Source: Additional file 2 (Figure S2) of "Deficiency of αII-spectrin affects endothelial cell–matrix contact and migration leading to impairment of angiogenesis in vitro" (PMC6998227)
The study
The authors use siRNA or shRNA to lower αII-spectrin, a scaffold protein of the membrane skeleton, in cultured human endothelial cells (primary umbilical vein cells, HUVECs, and the microvascular line HMEC-1), and test its part in actin organisation, adhesion, movement and capillary tube formation in vitro.

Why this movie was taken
It is the live-cell counterpart of the actin staining done on fixed cells. HUVECs expressing GFP-actin (green, reports actin) were transfected with siRNA against αII-spectrin (Sp) or non-relevant control siRNA (Nr) and filmed by video microscopy 72 h after transfection. The caption covers both treatments, but the first and last frames show one unlabelled field, so which treatment is shown is unsure. A weak red signal is also visible; its meaning is not stated for this movie. Frame interval, total duration and scale are not given, and no clock or scale bar is visible in those frames.

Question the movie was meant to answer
How is actin organised in living HUVECs under the siRNA treatment, and how do it and the cell shape behave over time?

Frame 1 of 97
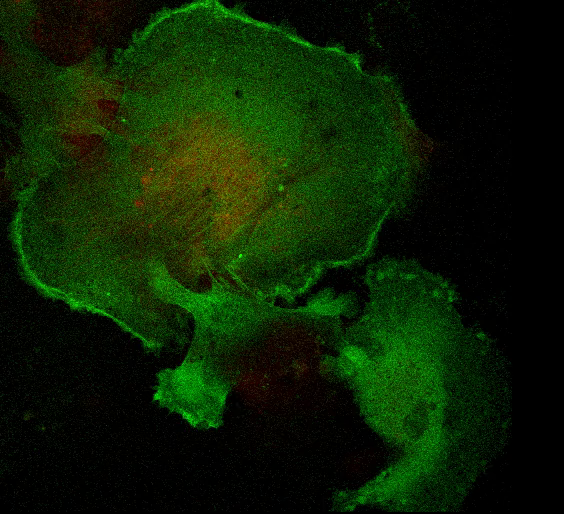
These endothelial cells move and hold their shape by balancing two actin systems. At free edges, Arp2/3-driven branching normally pushes the membrane out as lamellipodia, while deeper in the cell myosin-bound bundles, the stress fibres, pull on focal adhesions. αII-spectrin lies beneath the membrane, linking it to cortical actin. The experiment asks whether lowering spectrin upsets this balance, though whether this field is knockdown or control is unsure.

The largest cell is widely spread, and its GFP-actin is concentrated in a thin, ruffled band along its free edges, as expected of lamellipodia or cortical actin. The band breaks up where the cell meets a neighbour. Inside, GFP-actin is mostly diffuse, probably including much unpolymerised actin, but a set of fine, parallel bundles crosses the cell's centre toward the branched cell below. That smaller cell sends out several arms, one ending in a spiky, actin-rich fan that looks like a local protrusion; its other arms reach or overlap its neighbours. The crescent-shaped cell beside it has patchy actin along its margin and no obvious stress fibres. The unidentified second signal is strongest around the large cell's centre and also fills several GFP-actin-poor patches at the contacts, so those patches are not simply bare substrate.

Thin bundles could fit spectrin loss, but they need not. GFP-actin does enter HUVEC actin fibres (PMC4320108), yet it also labels monomer, which lowers their contrast (PMC4769141). One frame cannot show which edges are advancing.

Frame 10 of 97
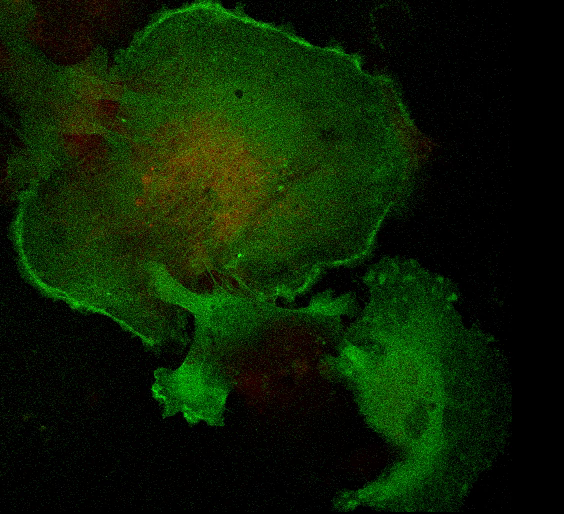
The branched cell is remodelling actin at the tip of its lower arm, while the cells' overall outlines nearly hold. One corner of the fan pushes out a small rounded lobe early in the interval. GFP-actin then gathers into a curled, bright rim there as the lobe is drawn back, and the lower margin goes from spiky to scalloped. This looks like protrusion followed by ruffling: Arp2/3-driven growth probably pushes the membrane out, but adhesions fail to hold it, so it folds or slips back. The fan ends with almost no net advance, and the arm's concave sides stay smooth, as expected of an edge under tension.

The contact with the large cell is changing too. GFP-actin thins out between the strands that cross it, and the GFP-actin-poor area grows by roughly a third, leaving straight strands more exposed. The two cells are probably drawing apart or thinning there while the strands stay attached.

The large cell's free edge band keeps its place, apart from a very slight inward shift next to the branched cell's arm, so this edge is not advancing; filaments could still turn over within it. The crescent cell's upper margin shifts only its actin patches. None of this identifies the siRNA.

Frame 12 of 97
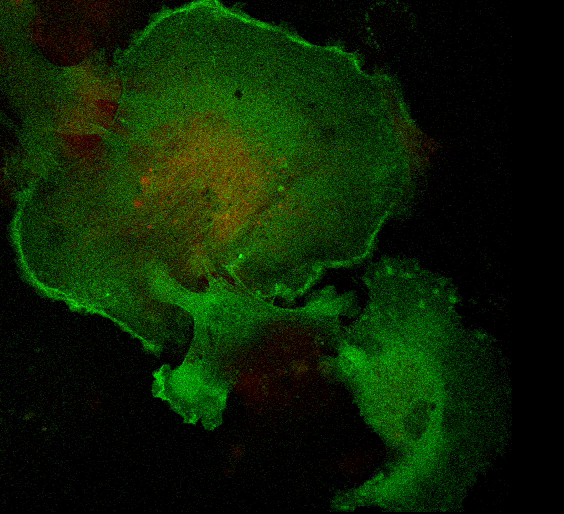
The recording most likely steps backward here, so the difference from the previous frame is not a response of the cells. GFP-actin faded steadily from frame 1 to frame 10, yet it is now brighter across the field than at frame 1, and the large cell's band next to the branched cell's arm lies slightly further out than it did then. This frame is best read as an earlier state of the same cells.

In that earlier state, the branched cell's fan already carries a strong ruffle. At its side, GFP-actin forms a ridge set back from the edge with a thinner sheet outside it, which fits a ruffle folding back or a new lamella growing beyond an older actin arc. The lower margin is rounded and notched, without the spikes of frame 1.

At the contact with the large cell, GFP-actin nearly fills the space between the crossing strands. Set in its proper order, this means the contact was more closed at first and has since opened, rather than the branched cell now protruding into it. The large cell's edge and the crescent cell's outline are otherwise much the same, which shows how slowly they change compared with the fan.

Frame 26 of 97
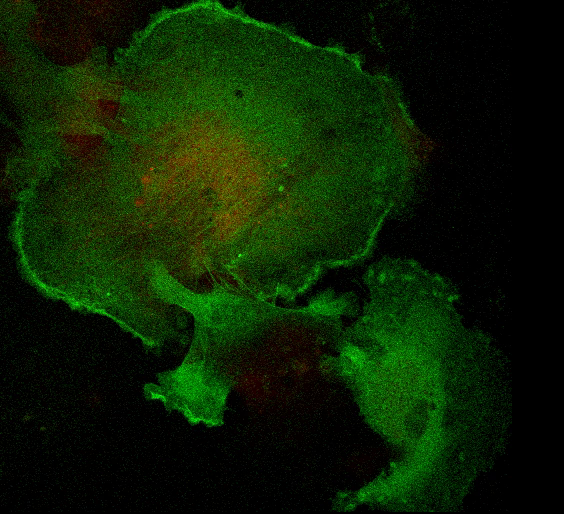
The branched cell moves its protrusive activity from one part of the fan to another. The lower margin first swells into a rounded lobe while the side lobe still ruffles. The lobe is then drawn back, the side ruffles shrink, and GFP-actin concentrates in a nearly continuous rim along the flattened lower edge. Finally the outer corner extends sideways into a blunt arm with an actin-rich edge, leaving a concave margin behind it. Branched actin growth probably drives each push, with retraction where adhesions stay weak. From about frame 20 the images are the ones that opened the movie, so this sideways arm is the same push I described near the start, not a second one.

At the contact with the large cell, the GFP-actin-poor space enlarges by about two thirds as material between the crossing strands clears. The strands look straight and distinct, consistent with retraction fibres left as the margins draw apart, although tension is not measured here.

The large cell's band shifts inward very slightly beside the branched cell's arm and otherwise stays almost in place. The crescent cell changes only in small marginal patches, so strong remodelling remains local.

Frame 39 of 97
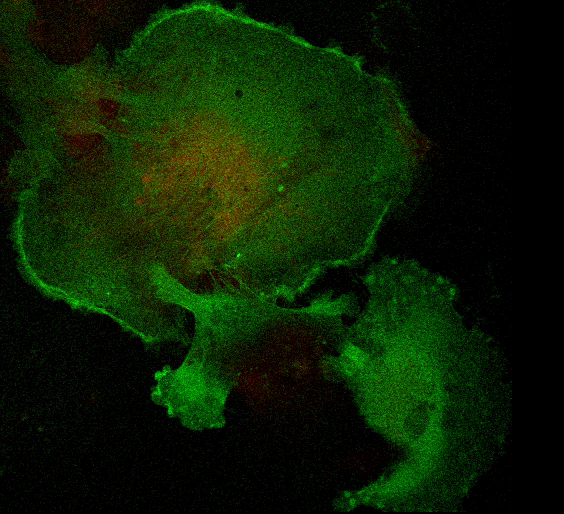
The branched cell takes back the sideways arm it had just made, so that gain did not last. GFP-actin at the arm's tip first curls into a loop, as in a ruffle folding back, and the arm then shortens into the fan; up to about frame 33 this repeats images already shown near the start, and new behaviour follows. The lower margin turns jagged and then rounds out slightly, while its continuous actin rim breaks up. By the end, GFP-actin is concentrated in small knobs along the fan's outer side. These are probably short-lived ruffles, though small blebs with an actin cortex could look similar. The fan has now given up both its lower lobe and this arm, which suggests that new adhesions there do not mature enough to resist the cell's pull, but no adhesion marker is shown.

The arm's concave side and the strands across the contact persist, so the older attachments seem to outlast the fan's protrusions, while the GFP-actin-poor space between the strands keeps widening. The crescent cell's upper margin gathers actin into more discrete spots without clear advance. The large cell's edge band holds its position along most of its length, but its end beside the branched cell's arm has begun to draw inward.

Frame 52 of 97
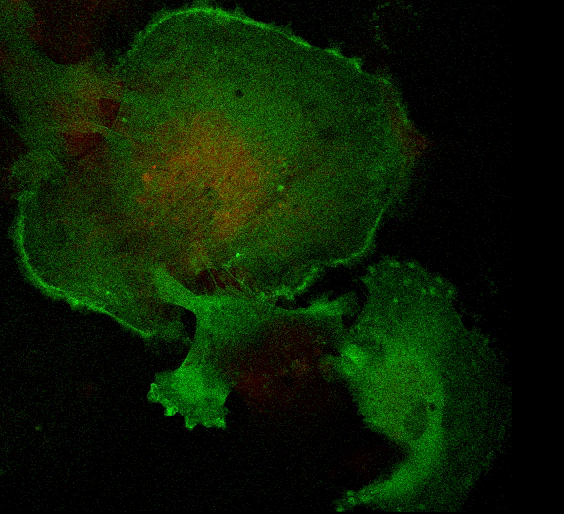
The branched cell now seems to hold its fan at a few points while the membrane between them pulls inward. The knobs along the outer side first merge into a smoother margin, and GFP-actin then lines the lower edge. By the end, that edge has become a row of actin-rich teeth separated by concave arcs. Such scallops are typical where adhesions pin an edge and cortical or membrane tension draws in the free stretches, so at least some attachments probably resist the pull for now. Small ruffles on the teeth could look similar. The fan still gains almost no ground.

The large cell is no longer static. Beside the branched cell's arm, the end of its actin band draws inward and leaves a faint, GFP-actin-poor sheet where the cell body had been, and the band along the opposite margin also shifts slightly inward. Because separate sides move toward the centre, slow contraction or inward flow of the peripheral bundle is more likely than drift.

Across the contact, the strands persist and separate more clearly as the GFP-actin-poor space grows. At its other contact, the large cell keeps fine strands beside GFP-actin-poor patches that still carry the second signal. The crescent cell's marginal spots become smaller, without clear advance.

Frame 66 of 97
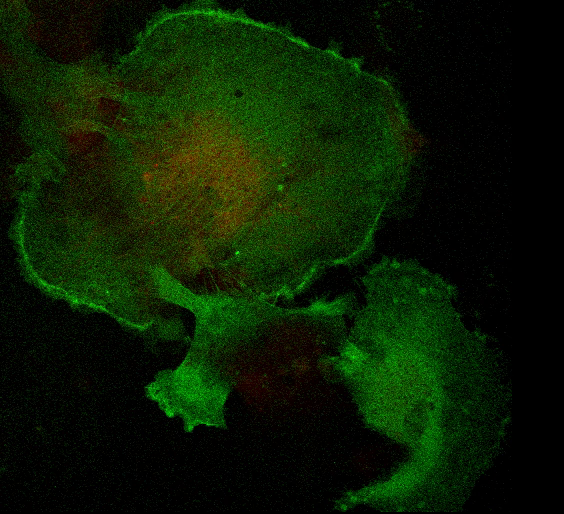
The branched cell gives up most of the actin teeth along its fan and keeps a few corners. Over the interval the lower teeth merge or are drawn in, leaving a pointed tip and an opposite corner joined by a shallow edge with a thin GFP-actin rim. Meanwhile the outer side stays active, its knobs opening into small curled loops, as in ruffles folding back. Probably the weaker attachments released while the corner ones held, letting cortical tension straighten the edge between them. This qualifies the pinning I inferred last time: most of those points were short-lived. The fan again gains almost no ground.

The large cell keeps pulling in its margin. The end of its band beside the branched cell's arm moves further inward and curls, leaving a faint sheet beyond it, and its far corner, rich in the second signal, begins to retract. Between its centre and its outer margin, on the side of its upper neighbour, GFP-actin falls by about a quarter against about a tenth near the edge, so actin or cytoplasm is being lost locally, not just bleached.

The strands to the branched cell persist, some fainter, as the GFP-actin-poor space there widens. At the other contact the patches between strands narrow slightly. The crescent cell's marginal spots weaken without clear advance.

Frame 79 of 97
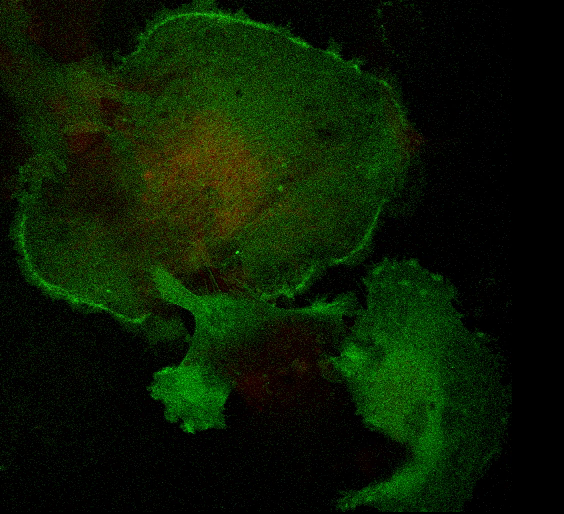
The branched cell replaces its fan's few corners and curled ruffles with a fuller, more ragged outline. The shallow edge between the two lower corners fills out and loses its thin GFP-actin rim, while actin gathers briefly in a knob at the lower tip. The curled loops on the outer side flatten and draw back slightly, and a shoulder builds where the fan meets the arm. The cell has probably turned from folding back ruffles to making many small protrusions around the margin. The corner attachments I inferred earlier therefore did not fix the fan's shape for long, and it still gains little ground.

Toward the crescent cell, the branched cell's other arm ends in a thinner, streaky tip in place of its earlier broad pad, suggesting that the sheet there is withdrawing and leaving fine fibres. Fewer strands stand out across the contact with the large cell, but those left remain straight, consistent with lasting tethers.

The large cell goes on contracting its margin: the band's end beside the arm moves further in and its far corner retracts again. Next to the strands, GFP-actin drops inside the large cell, so the poor zone now reaches into the cell and a curved edge is starting to bound it. The crescent cell's margin becomes slightly more jagged without clear advance.

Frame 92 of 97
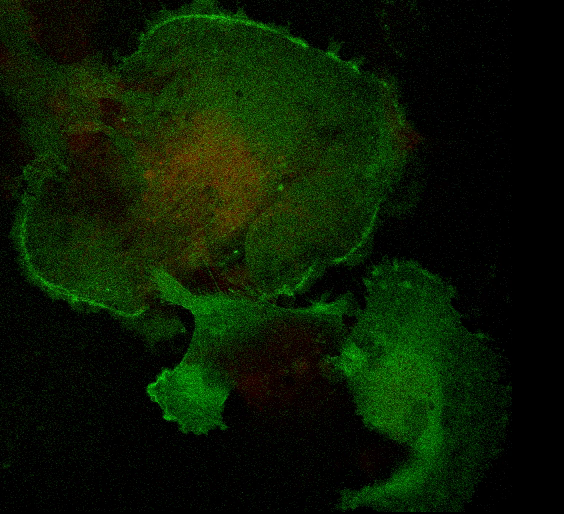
The branched cell moves its actin assembly to the outer side of its fan and builds a broader, more continuous protrusive edge. GFP-actin first forms a bright ridge on the shoulder near the arm, while a rounded lobe pushes out below it. The notch beneath the lobe then fills, the knob at the lower tip disperses, and by the end a scalloped actin rim lines the outer side and small teeth edge the lower margin. Branched actin growth probably drives this spread, with ruffling at the shoulder. The fan's area rises by about 6% over the interval, to about a fifth more than at frame 20, so it gains ground slowly although no single protrusion lasts.

Inside the large cell, beside the contact, the smooth curved boundary sharpens and shifts away from the branched cell, leaving a wider GFP-actin-poor zone behind it. This fits a thick sheet of cytoplasm slowly drawing back; the moving edge of an overlapping cell could look similar, and GFP-actin alone cannot decide.

Straight strands still cross the contact. The large cell's band continues inward, most clearly beside the branched cell's arm, where a faint sheet stays behind. The crescent cell's outline holds steady.

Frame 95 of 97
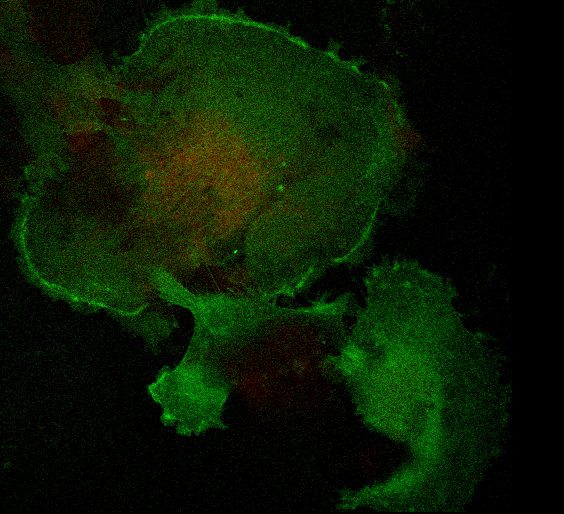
The branched cell breaks its fan's protrusive edge into separate lobes. Along the outer side, the looped actin rim flattens into a thinner, more angular line without moving outward, as if the ruffle there is settling. Just below, the small knob swells into a rounded, actin-rich lobe, and the notch between it and the lower margin deepens as the lower teeth become coarser. Actin assembly has probably shifted a short way along the edge, while the membrane between the lobes lags or is drawn in. The spike at the far corner stays put, so it may be an attachment point, and the fan's overall reach hardly changes.

The large cell's faint sheet outside its actin band draws back from the branched cell's arm, opening a wider clear space beside it. The curved boundary inside that cell is still there and shifts only a little over this short interval, so any withdrawal is slow. The strands across the contact and the crescent cell's outline hold steady, and the large cell's band moves in only slightly near the arm.

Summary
Endothelial cells balance actin-driven protrusion, myosin-driven contraction and adhesion. There is no clock, and each acquired image is held for two or three frames, so frames 12–97 contain 32 different images. Frames 1–11 show the same images as 20–33; the cells' true sequence runs from 12 onward.

The branched cell confines its fastest remodelling to one fan. It pushes out and withdraws a lower lobe (12–20), extends and withdraws one sideways arm (23–36, also shown at 2–10), forms actin-rich teeth separated by scallops (52), becomes ragged (79), then rebuilds a lobed actin rim (92–95). Single protrusions do not last, probably because new adhesions are weak, yet the fan's area grows by about a fifth between 20 and 95.

The large cell slowly pulls in. Its actin band moves inward at the top and left by 1–2% of the cell's width, its far corner by about 4%, and its end beside the branched cell's arm by about 7%, leaving a faint sheet behind. At the contact between these two cells, the GFP-actin-poor space grows more than threefold (12–95) while some straight strands persist. The crescent cell keeps its shape as its marginal spots give way to finer spikes.

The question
The movie answers this partly. In these living HUVECs, GFP-actin is mainly diffuse and peripheral, with fine parallel bundles through the large cell's centre. Their contrast against the surrounding signal does not fall from start to end, so they persist as the image dims. Dimming is uneven: about 24% in the large cell, 14% in the crescent cell and 9% in the branched cell. Bleaching alone therefore does not explain it. Cell shape changes quickly in the fan and slowly, by retraction, in the large cell.

The movie cannot show what αII-spectrin does. The treatment is unidentified, no matched comparison is visible and spectrin is not labelled. The companion movies follow isolated cells: the control cell sends out arms and polarises, while the knockdown cell spreads from a round start but stays compact with short spikes. Those different starting states do not allow this spread field to be assigned. Earlier work links αII-spectrin loss to slower adhesion and poorer migration in transformed fibroblasts (PMC4382279), but found no change in adhesion or stress fibres in dermal fibroblasts (PMC6132645), so thin bundles and short-lived protrusions are not diagnostic.

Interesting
1. The large cell's actin band moves inward from several sides (12–95) while a thin sheet remains outside it, most clearly at the left and beside the branched cell's arm. It may be a contracting arc. I am confident of the movement, which exceeds any drift, but not of the mechanism. A membrane marker with myosin II inhibition would test it.

2. The branched cell keeps cycling one fan, while its arm toward the crescent cell thins from a pad into streaks (12–95). Local Rac activity or weak adhesion could explain the fan. In HUVECs, local lamellipodia depend on Rac1 and myosin II (PMC4320108). A Rac biosensor with paxillin imaging, then local Rac photoactivation, would separate these.

3. The large cell develops GFP-actin-poor zones, one toward its upper neighbour, losing more than half its signal against about a quarter near the edge, and one beside the branched cell, bounded by a curve that moves slowly away from the contact (76–95). I am confident of the local loss; steady bundle contrast argues against a general focus change. The cytoplasm may be thinning or withdrawing, or an overlapping cell may be moving. Z-stacks with a membrane dye and a spectrin label would test it.

